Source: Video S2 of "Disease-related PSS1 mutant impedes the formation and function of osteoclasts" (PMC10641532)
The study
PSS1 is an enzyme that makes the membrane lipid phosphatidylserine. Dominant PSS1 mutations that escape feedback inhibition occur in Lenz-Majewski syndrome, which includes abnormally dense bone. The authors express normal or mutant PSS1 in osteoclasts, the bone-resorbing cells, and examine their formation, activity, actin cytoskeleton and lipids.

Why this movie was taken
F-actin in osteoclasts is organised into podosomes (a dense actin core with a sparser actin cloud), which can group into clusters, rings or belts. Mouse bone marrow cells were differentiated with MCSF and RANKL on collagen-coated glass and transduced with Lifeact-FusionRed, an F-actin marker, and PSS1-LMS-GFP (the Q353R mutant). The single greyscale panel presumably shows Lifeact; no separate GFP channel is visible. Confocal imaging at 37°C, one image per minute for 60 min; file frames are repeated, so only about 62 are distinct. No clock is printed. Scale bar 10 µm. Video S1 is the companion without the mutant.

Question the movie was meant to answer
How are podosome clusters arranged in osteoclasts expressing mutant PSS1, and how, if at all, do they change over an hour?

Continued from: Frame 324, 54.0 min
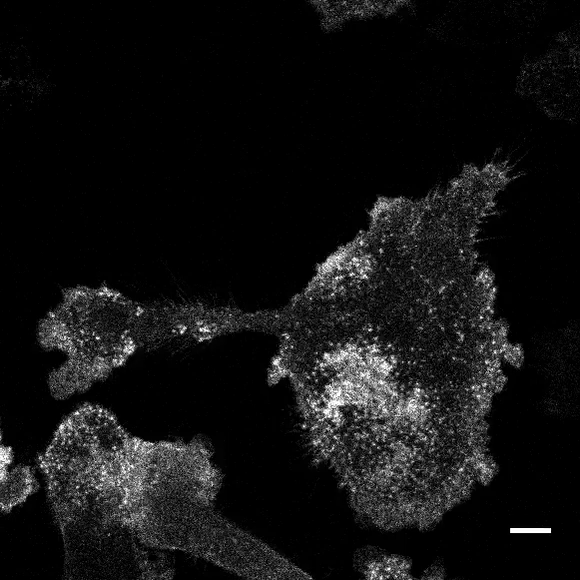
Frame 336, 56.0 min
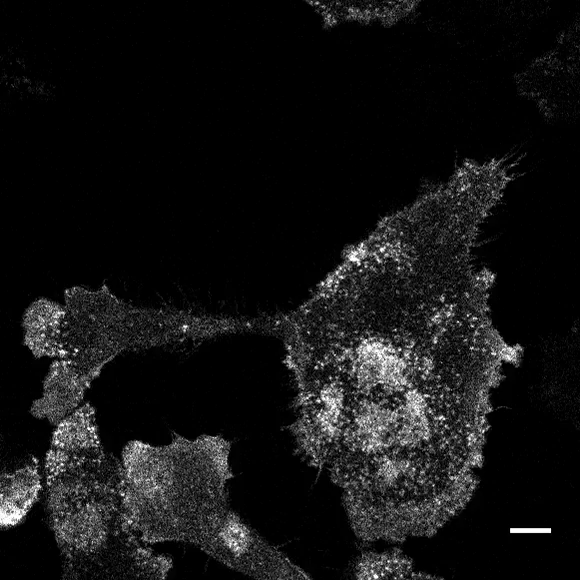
The large osteoclast breaks its podosome cluster into subclusters, the clearest division of the hour. Its oblique patch loosens by 55.0 min, and by 56.0 min sparse zones separate a compact upper patch about 12 µm across, a narrow strip toward the neighbour and a broader lower patch. F-actin has also returned to part of the recently thinned base, so disassembly between patches with new assembly below probably explains this better than the whole cluster moving. The pieces surround a small gap, but the lower patch is filled, so no ring has formed. On the arm, the outer corner retracts into an oblique edge while the punctate patch extends along it toward the tip.

The small neighbour nearly loses its two clumps and clears puncta from its body, keeping actin-rich end lobes. One lobe advances about 5 µm and meets the cell below at a visible boundary.

The two touching lower cells now show a dark gap along much of their junction, so the boundary lost at 54.0 min was more likely overlap than fusion.

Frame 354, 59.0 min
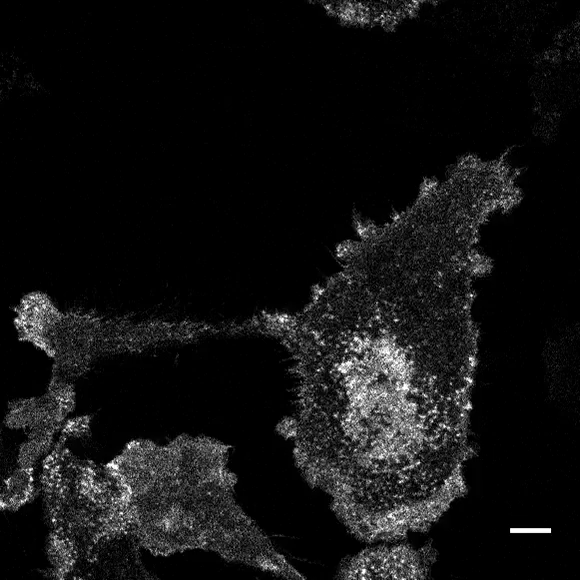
The large osteoclast reunites its podosome subclusters, so the division at 56.0 min was reversible. Dense F-actin bridges the upper and lower patches by 57.0-58.0 min, while the strip toward the neighbour breaks into puncta instead of joining. The result is an elongated, filled cluster about 20 by 31 µm with only small gaps, consistent with new cores bridging the patches while outlying ones disassemble. The arm loses its punctate patch, leaving small actin-rich lobes; the flank away from the neighbour retracts its projection and straightens, with puncta between it and the cluster by 59.0 min.

The small neighbour loses its last clumps and draws in its upper edge, leaving fibres, as actin brightens at the junction. Below, the dark gap closes but a bright boundary remains, favouring contact over fusion.

Across nearly an hour, the cluster repeatedly splits, frays and re-forms without becoming a ring or belt. Attributing this to mutant PSS1 requires the companion movie.

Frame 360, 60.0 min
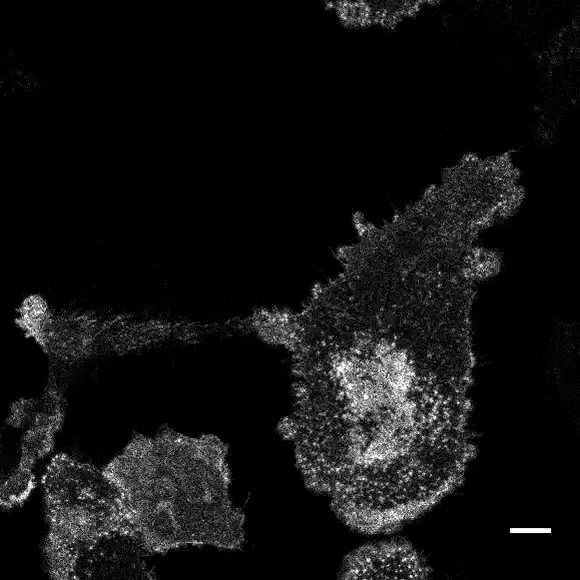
The large osteoclast ends the hour still remodelling a persistent podosome cluster. A cleft opens in its lower part on the side facing the neighbour, while dense F-actin sharpens along its lower border. Uneven core turnover probably explains this, since the rest stays filled and no ring encloses the gap. Separate puncta become more distinct around the base and the flank away from the neighbour, though they also sharpen in the round cell below, so focus may contribute. The basal margin loses a corner and smooths into a narrower actin-rich rim, perhaps as actomyosin draws it in; it is confined to that edge and is not a podosome belt.

The small neighbour's bright end lobe shrinks as its junction swells to about 9 µm, with fusion still unresolved. Among the touching lower cells, one withdraws its long tail by roughly 15 µm in a minute, leaving a concave actin-lined edge. Contrast across their boundary persists, favouring contact over fusion.

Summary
Osteoclasts attach through podosomes, actin cores that live about 1-5 minutes in other work (PMC3457939), so a cluster can outlast its parts. That happens here: the fine pattern of cores inside the large osteoclast's cluster is essentially replaced within about 3 min (correlation 0.37 after 1 min, 0.13 after 2, 0.05 after 3), yet the dense Lifeact-labelled patch stays for the hour. It is about 30 µm across at 0 min and sharply bounded by 10.9 min. Its F-actin then swells and thins: high near 15, 32 and 46-49 min, lowest at 22-23 min (more than a third below the 15 min value), and low again at 44 min. It clefts at 21-24 min, narrows to about 22 µm by 44 min, splits into subclusters at 56 min and rejoins by 59 min, ending near 20 by 31 µm. Uneven local assembly and disassembly probably drive this.

The margins meanwhile spread and retract by 5-10 µm, probably through branched-actin protrusion and actomyosin contraction. The small neighbour repeatedly reverses polarity and builds punctate patches lasting only minutes (such as 40.9-43.0 and 49-54 min). A bridge joins it to the large cell without proven fusion.

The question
In the large osteoclast, podosomes form one irregular, filled, off-centre cluster surrounded by scattered puncta. It changes shape, frays, splits and re-forms, but never becomes a ring or belt. The pocket at 49.0 min lies outside the cluster, and the actin-rich rim at 60.0 min follows only the base.

The companion cell without the mutant (Video S1) differs. It carries about 12 dense patches at a time (6-18), many near its edges, which dissolve and reappear elsewhere. Marking the densest 12% of each cell's area, the largest patch holds about 27% of the dense area there, against about 89% here. After 10 min, 18% of the dense area overlaps its former place there (12% expected by chance), against 53% here, and still 39% after 50 min. Core patterns renew at a similar rate in both cells (0.41, 0.19 and 0.10 at 1, 2 and 3 min there). So the difference is not slower core turnover but new cores repeatedly forming in the same place. The companion shows brief podosome arcs but no lasting ring or belt either, so their absence is not specific to the mutant.

This is one large cell per condition, differing in size and perhaps maturity. No GFP channel is visible, and focus shifts may add to some dimming, especially at 20-22 min. The pair fits mutant PSS1 promoting one persistent cluster but cannot establish it without counts across many cells.

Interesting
1. The cluster keeps its place while cores renew and nearby margins move; its centre shifts only about 10 µm in the hour. Substrate adhesion, or a local signal such as phosphatidylserine on the inner membrane leaflet, may make cores re-form there. I am confident of the persistence but unsure of the cause. Faster imaging of Lifeact with vinculin or an integrin marker, plus a phosphatidylserine probe such as lactadherin-C2, could test this.

2. The cluster's F-actin rises and falls together, with crests about 15-17 min apart, while other cells stay steady. Shared actomyosin could couple the cores, since myosin-decorated filaments link podosomes in other cells (PMC5062568), but three crests are too few to call a rhythm. Longer movies with focus lock and a myosin inhibitor would test it.

3. The bridge repeatedly widens and thins (about 10 µm at 46-49 min, narrow again at 51 min). It could be a stalled fusion, a reversible contact or an existing link within one cell. My confidence in any of these is low. Photoactivated cytoplasmic GFP spreading across it would reveal continuity, and annexin V would show exposed phosphatidylserine, which marks sites of osteoclast precursor fusion in other work (PMC11237014).

